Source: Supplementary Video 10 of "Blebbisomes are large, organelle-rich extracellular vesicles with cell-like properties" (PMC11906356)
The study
The authors examine very large membrane-enclosed extracellular vesicles released by normal and cancer cells, asking how they form, what they contain and how they behave, mostly in culture but also in more physiological settings.

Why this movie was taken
It is part of the work inside a living animal. Mouse melanoma B16-F1 cells were injected into the head of zebrafish embryos at 48 h post fertilization. The movie follows one large extracellular vesicle that came from an implanted cell. The single grey channel is a Lifeact probe, which labels filamentous actin (mEmerald in the caption, GFP in the methods); brighter means more probe signal. The cells also carried a histone H2B-mCherry nuclear marker, which the caption does not list for this movie. Spinning-disk confocal, one panel. The caption gives 52 h post fertilization; the methods say imaging began at 56 h. The field is 16 × 16 µm (174 × 174 pixels). The movie covers 33 min in 33 frames, so about 1 min apart (inferred); no clock or scale bar is printed.

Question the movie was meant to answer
Inside a living embryo, do the shape, outline and actin signal of this vesicle change over time, and if so how and where?

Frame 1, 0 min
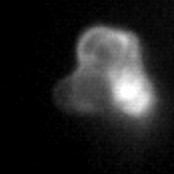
This is a large vesicle shed by a melanoma cell into the head tissue of a living zebrafish embryo: a membrane-bound parcel of cytoplasm that carries the parent's Lifeact probe. In intact cells, a thin actin cortex under the membrane, tensed by myosin, holds the surface round. Where it weakens or detaches, internal pressure pushes out a bleb, and actin assembly can rebuild the cortex and pull it back or drive protrusions. The movie asks whether a vesicle cut off from its cell still does any of this.

At the start the vesicle is roughly 10 µm across and far from a simple sphere, so its tension is probably uneven or neighbouring tissue is squeezing it. One rounded lobe has a continuous Lifeact rim, consistent with an actin cortex, thickened on one shoulder. It encloses darker areas bounded by a faint arc, perhaps vacuoles or an overlapping lobe. A second lobe is dim with little rim, as expected of a thinly corticated bleb, though it could lie out of focus. The third holds an intense Lifeact mass, probably concentrated F-actin, although Lifeact also binds monomer, and local thickness adds signal. Actin is therefore strongly polarised, but one frame cannot show whether it is turning over, or confirm that the vesicle is fully detached.

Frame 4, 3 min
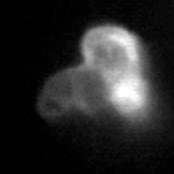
The vesicle is remodelling within minutes: its actin-poor lobe pushes outward while cortical actin builds up in the rounded lobe. The dim lobe's tip advances about 1.5 µm, mostly after the first minute and at up to about 0.7 µm/min, and keeps only a faint Lifeact rim. This fits pressure-driven, bleb-like expansion, though it is slower than typical cell blebs, which inflate within 10-30 s [PMC4632591]. A faint arc crosses the lobe behind its tip, perhaps old cortex left behind, or just an overlapping fold.

Meanwhile the shoulder patch on the rounded lobe grows into a thick crescent running down its flank, and Lifeact also gathers beside the deepening notch. The lobe's signal rises by about a fifth, nearly all of it between 1 and 2 min. Filaments are probably being assembled or recruited there, and myosin, unseen here, could be tightening that neck. The intense Lifeact mass keeps its size and signal, so nothing shows it contracting to drive cytoplasm into the weak lobe; any inflating pressure must come from elsewhere, perhaps from tension in the rounded lobe's cortex. Rotation, focus shift or squeezing by embryo tissue could contribute, especially to the sudden rise, but unequal changes in the different lobes argue against simple drift.

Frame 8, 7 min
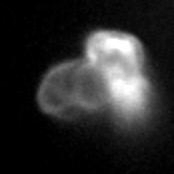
The vesicle now appears to be rebuilding cortex over its bleb-like lobe while actin gathers just beneath the surface of the rounded one. The dim lobe has stopped lengthening; it fills out sideways into a smoother oval, and by 6-7 min the Lifeact rim along its outer edge is clearer. That fits actin reassembling under bare membrane and halting expansion, as in cell blebs. The whole lobe brightens at 6 min, so focus contributes, but at 7 min it has dimmed again and the rim still stands out from the interior, so a real gain in cortex is likely.

In the rounded lobe, the surface moves out about 0.3 µm at 5 min, leaving a dim gap above the actin crescent. This suggests membrane lifting off old cortex, or the crescent pulling inward. By 7 min the top has dropped by nearly 1 µm and flattened, and the crescent has become a thick, bright band close beneath it, probably through contraction or new assembly.

The intense mass flickers brighter at 5 min along with the rest of the vesicle, then returns to its earlier signal and size. It still gives no sign of contracting, so the actin being visibly rearranged is that of the rounded lobe and the dim lobe's rim.

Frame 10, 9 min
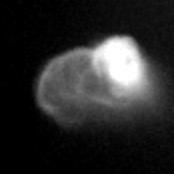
The vesicle's actin-rich half now gathers, by contraction or folding, in a single abrupt step while its weak lobe swells. At 8 min the weak lobe only shifts about half a micrometre toward the rounded lobe, and both Lifeact concentrations look softer. By 9 min the rounded lobe and the intense mass have merged into one compact, saturated body: its top sinks about 0.6 µm, and the diffuse lower end draws in by more than 1 µm. The dim lobe brightens by less than a tenth, so this is a local gathering of actin and not brighter illumination.

At the same time the dim lobe widens by about 0.6 µm on its upper side and up to 1 µm on its underside, makes the notch shallower and bulges past the faint inner arc, while its tip stays put. Myosin-driven contraction might be squeezing cytoplasm toward the thinner cortex, with the arc perhaps marking older cortex left behind, but no marker here reports myosin or pressure. Rotation that stacks the two bright lobes along the viewing axis could look similar, and saturation hides whether total actin rose.

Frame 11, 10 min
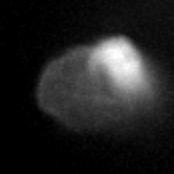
The vesicle holds its contracted, two-part shape, with no sign yet of the actin-rich half relaxing or the swollen lobe being pulled back. The tip and upper edge of the weak lobe stay within a fraction of a micrometre of their earlier positions, so the internal pressure and the resisting cortex and surrounding tissue are probably near balance. Its underside looks slightly fuller and smoother, a change too small to count as renewed blebbing.

The Lifeact signal falls in both halves, and the weak lobe's rim and inner arc blur away together. A shift in focal depth explains this better than sudden actin disassembly, so cortex loss cannot be claimed.

With saturation gone, the actin body shows internal shape: a thick band slants down the outer flank, with a fainter arm hooking around a dim pocket. This suggests a folded or curved actin-rich cap enclosing cytoplasm or a vacuole. My 9 min description of one compact body was therefore too simple, and some of that apparent merging was probably saturation.

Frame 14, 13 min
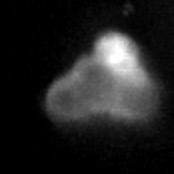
The vesicle abruptly breaks its brief balance: its swollen weak lobe narrows and swings while the actin-rich cap stays nearly in place. By 11 min the lobe's underside has drawn in by over 2 µm and its tip has risen about 2 µm; by 12 min the tip has dropped again by more than that. Such opposite swings around a steady cap argue against simple drift, though tilting or tissue pressure could bend the lobe.

A second rounded lobe sharpens at 11 min under the cap, with a continuous Lifeact rim joined to it and a brighter patch where the lobes meet. The dim pocket I took at 10 min for cytoplasm inside a folded cap, or a vacuole, is probably this lobe's interior. By 13 min it is broader, with a brighter underside.

From 12 min the weak lobe's upper side is pulled inward beneath a thickened Lifeact band, which fits cortex rebuilding and contracting, as in bleb retraction. Meanwhile the cap regathers into a tight knob, giving three lobes, but changing focus limits claims about actin amount.

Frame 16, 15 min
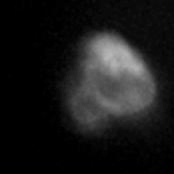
The vesicle folds up from a splayed three-lobed form into a compact body, with its weak lobe shortening against the actin-rich part. Most of the shortening comes first: by 14 min its tip has drawn in about 1.3 µm, while its concave upper side rounds outward and its lower end extends about 1 µm. That fits cytoplasm being redistributed under pressure and weakens my 13 min reading of a retracting upper side. By 15 min the upper bulge has faded into a haze whose faint outline lies only about 0.4 µm further in, leaving a small lower lobe distinct. Much of this second step is therefore probably the lobe tilting out of focus, though some cortical contraction may be mixed in.

The tight actin knob loosens into a broad cap along the outer flank and merges smoothly with the rounded lobe beneath. A curved Lifeact band, strongest at the lobe's lower edge by 15 min, separates it from the weak lobe, perhaps overlapping cortices or a contractile neck. Dimming may be focal, so actin loss is uncertain, but its spread suggests a cortex still being rearranged.

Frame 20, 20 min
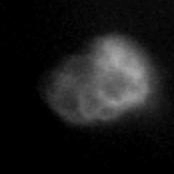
The vesicle reverses its folding: the weak lobe re-expands sideways while an actin ring becomes clearer in the actin-rich half. From 16 min a dim bulge fills in along the flank, mostly after 17 min, and by 20 min the lobe's outer edge has moved out about 1.7 µm. Its lower tip draws in by about 0.8 µm, so this is redirected swelling rather than drift of the whole vesicle. Growth at about 0.5 µm/min is slow for a classic bleb, suggesting gradual cytoplasmic flow or restraint by cortex and tissue.

In the rounded lobe, Lifeact closes around the dim pocket, most clearly below it at 19-20 min, and the lower rim comes to lie nearer the pocket's centre. The lobe's outer flank ends where it began, so this half as a whole has not contracted. Local cortical assembly could still be feeding the weak lobe, but a rimmed lobe seen end-on fits as well. Signal dips by about a sixth near 18 min and recovers by 20 min, so focus also contributes. By 20 min faint arcs divide the weak lobe into chambers, perhaps old cortex left behind successive bulges, or overlapping folds.

The bulge's quick return strengthens the view that its fading at 15 min was partly a tilt out of focus.

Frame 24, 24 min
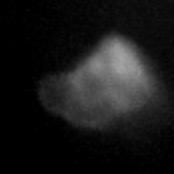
The vesicle loses its actin ring from view and shifts its brightest actin toward the cap, while the weak lobe pushes out a new rounded tip. The ring is well defined at 21 min, then fades as its dim pocket shrinks; by 24 min neither is distinct. Since the weak lobe's outer edge sharpens to 23 min, uniform defocus is unlikely, but tilting could hide the ring, so disassembly is only possible.

From 21 min a notch forms in the weak lobe's upper side, and its tip advances about half a micrometre by 22 min, then stalls. That again fits slow, pressure-driven bulging beside a better-supported patch of cortex. The advance is over before most of the ring has faded, so the two overlap too little to show whether ring contraction drives the bulging or ring loss ends it.

Between 23 and 24 min the dim bulge beside the cap flattens into a straight, sloping edge with a Lifeact patch behind it, while the cap becomes peaked. Actin may have reassembled there and pulled the surface taut, though rotation could also bring existing cortex into view.

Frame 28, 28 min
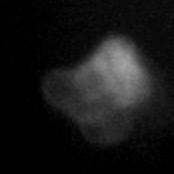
The vesicle inflates a new bleb from the underside of its weak lobe, the clearest bleb so far in form. Until 25 min the lower surface holds, bounded by a thin Lifeact rim, with at most a trace of haze beyond it at 26 min. By 27 min a very dim, almost rimless bulge extends nearly 1 µm past the old surface, and by 28 min it has gone another 0.4 µm and widened into a rounded lobe. The advance thus takes about two minutes, peaking near 0.7 µm/min: slower than the 10-30 s of a classic bleb [PMC4632591] and much like the weak lobe's push at 3 min, though frames a minute apart could miss a faster burst. The former rim remains as a faint arc across its base, which fits membrane detaching from, or escaping through, existing cortex. This supports my guess that such inner arcs are old cortex.

Meanwhile Lifeact spreads from the cap down the outer flank, ending in a sharp border beside the bleb as the cap's flank draws in slightly. Contraction there could raise internal pressure, while the side lobe's tip retreats about 0.4 µm, perhaps yielding cytoplasm. Tilting could also bring a hidden lobe into view.

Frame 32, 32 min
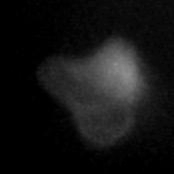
The vesicle stabilises its new bleb instead of pulling it back. At 29 min the bleb has a thin Lifeact rim, and the old cortex shows clearly across its base; its end then stays within about 0.4 µm, and the rim stands out more strongly at 30-32 min. That fits cortex reassembling under bare membrane and halting growth. From 30 min the inner arc fades and by 32 min is barely traceable, even though the bleb's own rim is still clear, so old cortex is probably thinning or turning out of the focal plane. The bleb's interior keeps a nearly constant brightness while the adjoining lobe dims to match it, which is no proof that their contents are mixing. Cell blebs usually retract within a minute or two [PMC4632591]; this one has lasted about five.

The side lobe swings about 1 µm toward the cap in two steps, at 29-30 and 31-32 min, and extends slightly at the end without clearly narrowing, perhaps through cortical tension or tissue pressure. The cap's outer flank draws in, but its dimming cannot be assigned to actin loss. The vesicle is still remodelling.

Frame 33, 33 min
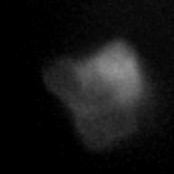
The vesicle is still redistributing actin in the last frame, building a broader, better-defined cap while its side lobe draws back. Lifeact spreads from the outer flank across the cap's upper side, and a patch like the one seen around 29-31 min returns at the notch where the side lobe begins. The side lobe's tip retreats about half a micrometre, undoing its brief extension, so cortical contraction near the notch might be pulling on it, although tilting could also bring existing cortex into view.

The return of the patch suggests that its loss from the 32 min view was partly focal. The lobe above the bleb is again brighter than the bleb itself, so their match at 32 min was transient and the two compartments had not simply blended. The bleb persists about six minutes after it formed, its end nearly fixed and its inner arc still untraceable, though its rim is blurred.

Over 33 min this vesicle repeatedly swells, folds and shifts actin inside the embryo, which fits a working cortex, but tissue forces and rotation remain untested.

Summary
The vesicle behaves like a small contractile sac: a cortex of actin filaments appears to hold its membrane, and contents bulge out where that cortex is thin. Lifeact shows the actin; myosin and pressure are inferred. At 0 min it has a rimmed round lobe, a dim lobe and an intense actin mass. The dim lobe extends by 3 min as actin builds in the round lobe, and its thin rim is clearer by 7 min. Between 8 and 9 min the actin-rich parts gather into one body as the dim lobe widens. The vesicle then splays into three lobes (11-13 min), folds compactly (15 min) and re-expands sideways (20 min). An actin ring around a dim pocket is clear at 19-21 min and lost from view by 24 min. A nearly rimless bleb emerges at 27 min, gains a rim by 29 min and persists to 33 min. From 9 min, actin stays concentrated in a cap on one side while the dimmer side does most of the bulging. Total signal halves between 6 and 18 min, partly recovers by 21 min, then declines again. The recovery points to focus or tilt as well as bleaching, so actin loss cannot be read from it.

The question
Yes: shape, outline and actin distribution all change repeatedly inside the embryo, over one to several minutes. The outline goes from three lobes (0 min) to two (9 min), a compact body (15 min), a peaked body with a side lobe (24 min) and a cap with two dim lobes (33 min). The largest outline changes occur in the actin-poor region; actin rearranges mainly in the cap, its flank and the notches. The movie answers "whether" and "where" clearly, but "how" only partly. The 27-29 min frames best support blebbing and cortex repair, with bulges advancing at up to about 0.7 µm/min. In the paper's culture movie of a blebbing vesicle (Supplementary Video 1), bulges come and go within about a minute; frames a minute apart would miss such cycles. One focal plane cannot exclude rotation or tissue squeezing, measure total actin, or prove detachment, and this is one vesicle.

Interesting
First, the vesicle keeps a lasting actin-rich side from 9 to 33 min despite large shape changes. It may retain or rebuild polarity without the parent cell. Zebrafish stable-bleb cells hold a similar shape, a contractile rear behind a weakly corticated bleb, through feedback between cortical flow and contractility [PMC4328143]. I am fairly sure of the asymmetry, less of its cause. Volumetric imaging with a membrane marker and a myosin reporter, plus photobleaching recovery of labelled actin, would test whether the cap turns over.

Second, the bleb formed at 27 min gains a rim yet is not retracted for about six minutes, and its inner arc is barely traceable by 32 min. Weak myosin recruitment could allow repair without retraction; alternatively, a stronger cortex elsewhere could hold the bleb out, as flow out of the weak bleb cortex does in stable-bleb cells [PMC4328143]. My confidence is moderate; imaging ezrin, myosin and cortical flow, with and without ROCK inhibition, would separate these.

Third, the actin-rich parts gather abruptly between 8 and 9 min as the weak lobe widens. A calcium or Rho pulse might trigger contraction, but this is speculative, since folding or focus could mimic it. Faster volumetric imaging with calcium or active-Rho sensors, and local myosin inhibition, would separate these.

